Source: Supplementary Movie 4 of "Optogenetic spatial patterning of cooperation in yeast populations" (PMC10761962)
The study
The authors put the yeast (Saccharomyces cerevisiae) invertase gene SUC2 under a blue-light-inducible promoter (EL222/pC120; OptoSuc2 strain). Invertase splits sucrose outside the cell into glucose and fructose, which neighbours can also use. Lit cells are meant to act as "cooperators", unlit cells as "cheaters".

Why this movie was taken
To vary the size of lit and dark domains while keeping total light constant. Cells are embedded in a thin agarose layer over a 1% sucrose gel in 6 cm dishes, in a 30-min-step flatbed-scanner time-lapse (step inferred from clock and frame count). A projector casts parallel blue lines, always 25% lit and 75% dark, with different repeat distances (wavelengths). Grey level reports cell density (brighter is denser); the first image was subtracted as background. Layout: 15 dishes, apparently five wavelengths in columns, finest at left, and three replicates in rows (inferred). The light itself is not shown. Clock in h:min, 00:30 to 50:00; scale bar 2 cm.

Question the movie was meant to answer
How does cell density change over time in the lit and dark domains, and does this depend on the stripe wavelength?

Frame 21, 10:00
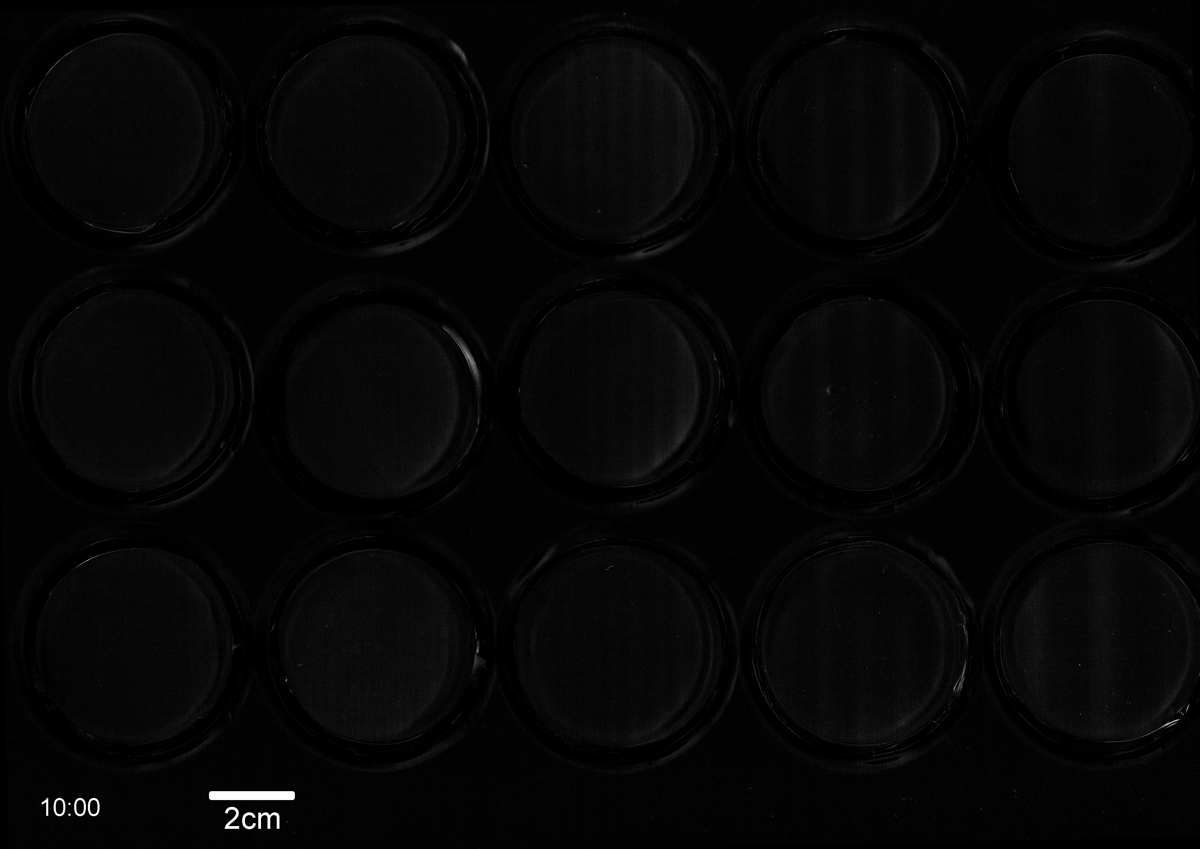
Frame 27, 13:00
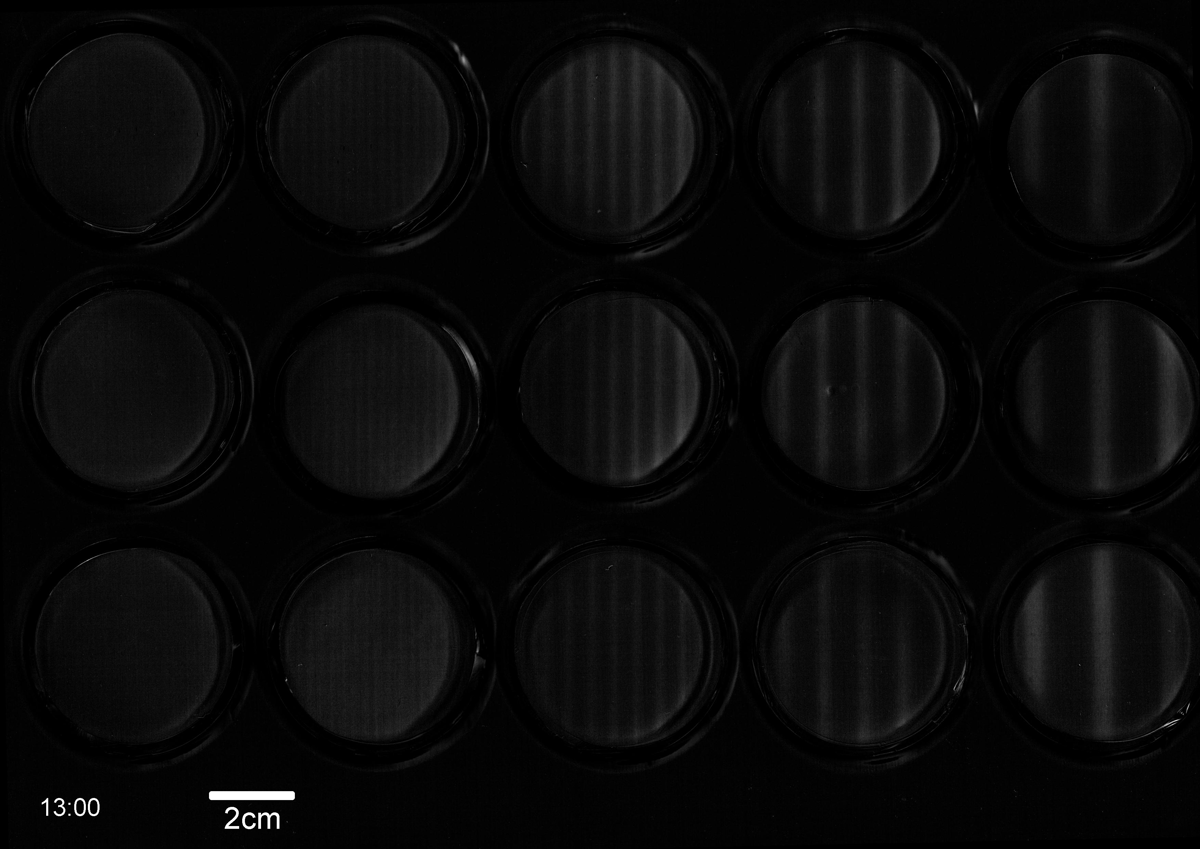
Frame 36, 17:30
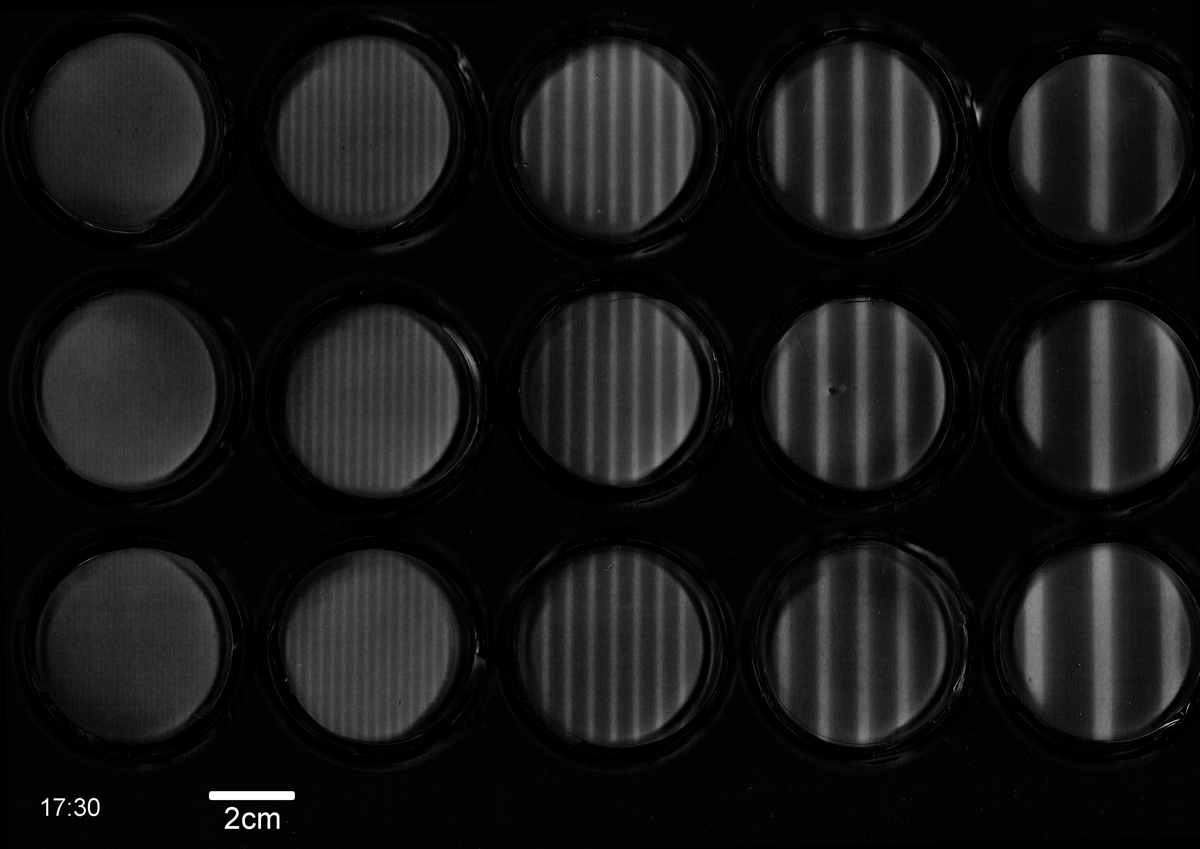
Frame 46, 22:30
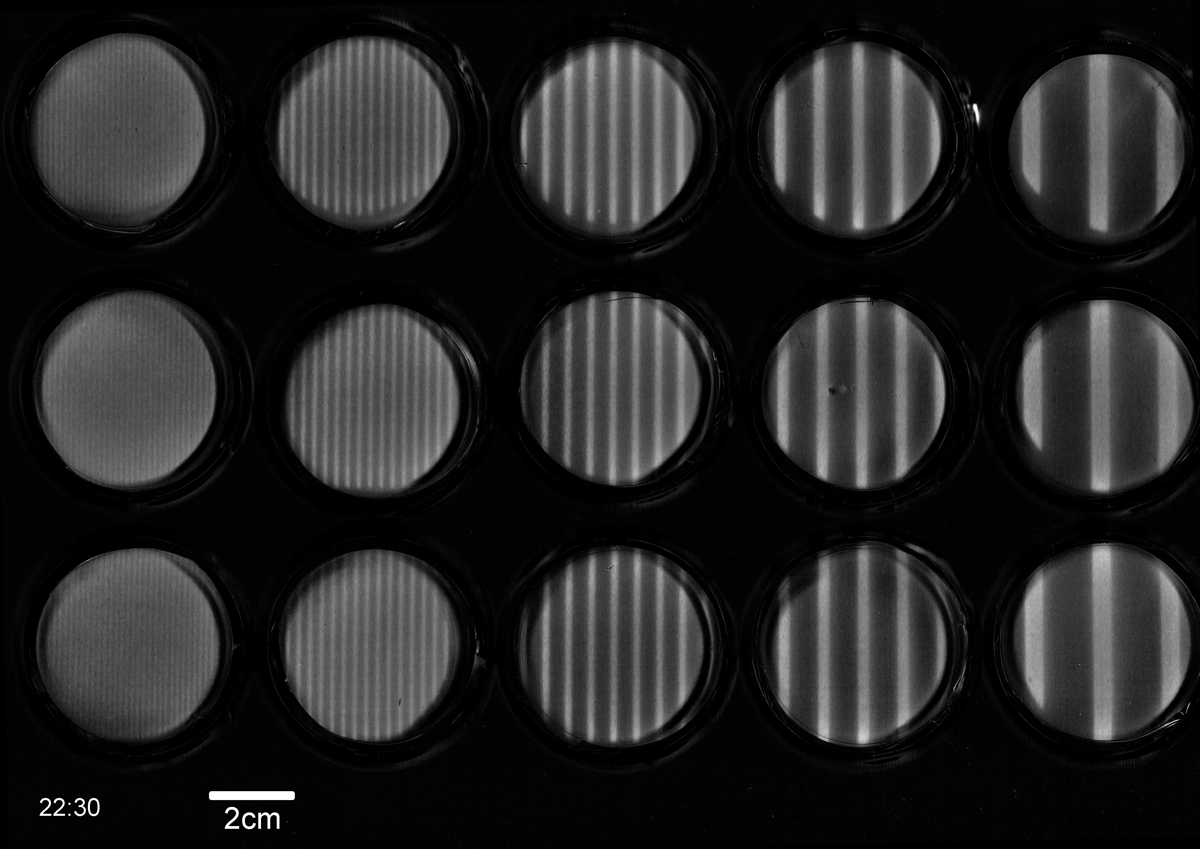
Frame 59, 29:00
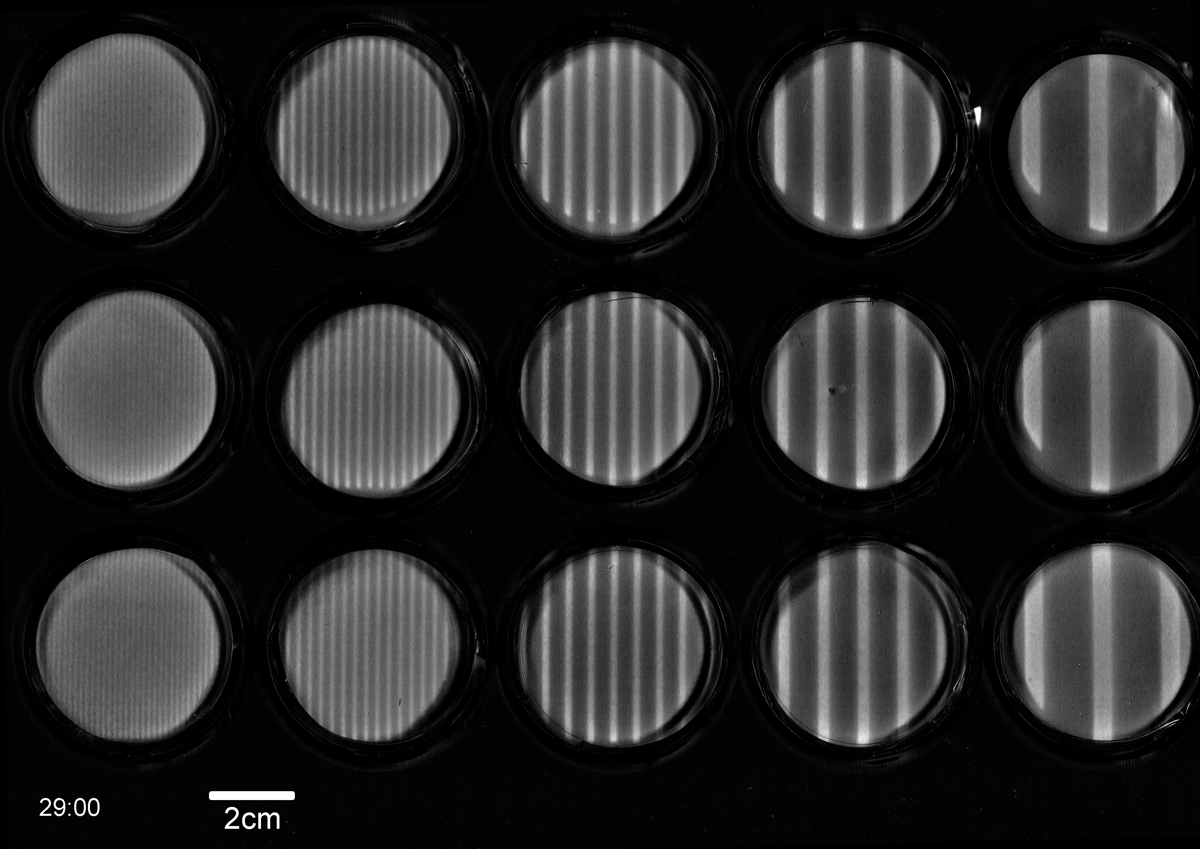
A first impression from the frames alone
Soft-sided bands become step-like, ending in a two-level profile instead of a diffusion gradient. Seen: at 13:00 to 17:30 the bands have soft flanks fading into the gap; from about 24:30 the band stands as a relatively sharp step on a nearly flat grey gap, and stays so to 50:00. A pool of freely diffusing sugar feeding cells by distance should leave a graded shoulder. Inference: the final difference may be partly cell-autonomous, set by whether a cell was lit (hexose captured at its own wall, or a different final size or scattering per cell), while the shared part of growth evens out to a common dark level. Scattering that flattens at high density could sharpen or flatten the profile artificially.

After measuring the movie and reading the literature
Yeast growth bands sharpen, then gaps fill
In all six edges measured in the coarsest dishes the lit yeast band becomes about twice as sharp between 13 and 25 hours, but a shoulder remains on the dark side, and the paper's own model of shared, diffusing sugar already gives this shape without lit cells keeping sugar for themselves.

No sugar was measured, no cells were counted across the edge and no SUC2 control was available, so the cause below is inferred. The shape change is seen.

Lit yeast make invertase and split sucrose; dark neighbours use the hexose that escapes. The first reader saw soft bands become steps on a flat floor and suspected that the final level is set inside each cell by whether it was lit.

Sharpening is real. In the coarsest dishes 6 of 6 edges narrow; the upper half of the edge goes from 1.08 to 0.55 mm, mostly between 17.5 and 24.5 h. In the second-coarsest 18 of 18 narrow, but less. In Movie 3 18 of 18 edges across three line widths narrow by the same measure; the broader 10-90% measure fails in 2 of 6 at 2.8 mm. Undoing the scanner's response does not remove the step. The final width is near the resolution bound, so it is an upper limit.

'Two-level' is too strong. One millimetre outside the edge 9-29% of the step remains at the end.

The order of growth is consistent: centre first, then edge, then far gap, each at 6 of 6 edges.

A soft final shoulder is not what shared sugar must leave. The authors' equations, in which all hexose is shared, sharpen the edge over the same hours. In the model this needs sucrose arriving from the dark: with no sucrose diffusion the edge does not sharpen, though weaker sucrose diffusion or altered hexose diffusion still allows it. The match is qualitative. The model's early edges are too soft, its edge peaks far too high against an almost flat plateau (4 of 6 edges slightly raised), and its dark plate grows many times too much. What fills the gap late is therefore open.

The cell-autonomous reading meets contrary evidence: lit cells end at 91-104 grey in 9.8 mm lines and 133-148 in 2.8 mm lines, 3 of 3 dishes each; uniformly lit plates end well below lit stripes; light does not change WT readings. A small self-capture advantage is not excluded, and depletion of another nutrient was not tested.

The source paper already gives sucrose inflow, frontier growth and simulated soft-then-sharp profiles. An earlier light-controlled study saw lit growth first and cheater growth later. Only the edge-width time course is added. Cell counts and sugar readings across the edge at 17-25 h would test the mechanism.

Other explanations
1. Cell-autonomous final level (hexose kept at the own wall, different yield, size or scattering). For: the step sits at the light edge and the plateau is flatter than the diffusion model predicts. Against: lit state does not fix the level. In Movie 3, lit centres end at 91-104 grey in 9.8 mm lines (3 of 3 dishes), 133-148 in 2.8 mm lines (3 of 3) and peak at 217-219 in 0.35 mm lines in 2 of 3 dishes, 213 in the third. Uniformly lit plates end near 4e8 CFU/mL, striped bands near 1e9. WT readings do not change with light; that control does not test SUC2-expressing cells specifically. My self-capture variant hardly changed the edge, but its parameters were assumed, so it does not exclude a contribution. 10% as main cause.
2. Nonlinear scattering making the step. Against: correction slightly sharpens it. 3% for the step; plateau flattening remains possible.
3. Another nutrient depleted in the band. PMC8386412 attributes a ring to this. Not tested here. 10%.
4. Blur. It limits the final width and hides edge peaks, but a fixed blur cannot cause sharpening. 2%.

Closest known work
Nearest: PMC10761962 (source, opened): same plates, same mechanism, final profiles, and simulated soft-then-sharp profiles. Left as new: a measured time course of edge width and the 6-of-6 order centre, edge, far gap.
PMC8386412 (opened, passages): light-controlled SUC2 lawn; growth mainly in the lit spot at day 4, much cheater growth by day 7, ring attributed to nutrient competition. Differs: days, single spot, no edge-width time course seen.
PMC8926250 (opened, passages): theory that interaction range depends on density and uptake/diffusion; cross-feeding, not light patterns.
PMC3153487 (opened, passages): cells capture little of their own hexose; clumps capture more.
PMC10846273 (opened, passages): about 1% of hexose retained by producers.

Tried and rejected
- 10-90% width as sole measure: mixed with halo and gap filling; in Movie 3 it is not monotonic for 5.6 and 2.8 mm, and only 4 of 6 edges narrow at 2.8 mm.
- Scanner nonlinearity as cause of the step: correction sharpens it.
- Self-capture model: negligible effect, assumed parameters.
- Leak-free model: sharpens, but gap stays empty and edge peaks reach 5e9.
- My earlier wording that the final plateau is 'often dished' was too broad: 4 of 6 edges, small.
- First tilt fit unstable and unused. Checks and part of 28 failed; redone in 5 and 35. One Movie 3 value (9.8 mm, 52.5 h) is an edge-finding failure.
- My re-run ends about 20-25% above the paper's own simulated uniform curves (3.7e8 against about 3.1e8 lit; 1.2e9 against about 9.4e8 dark), so absolute densities are approximate.

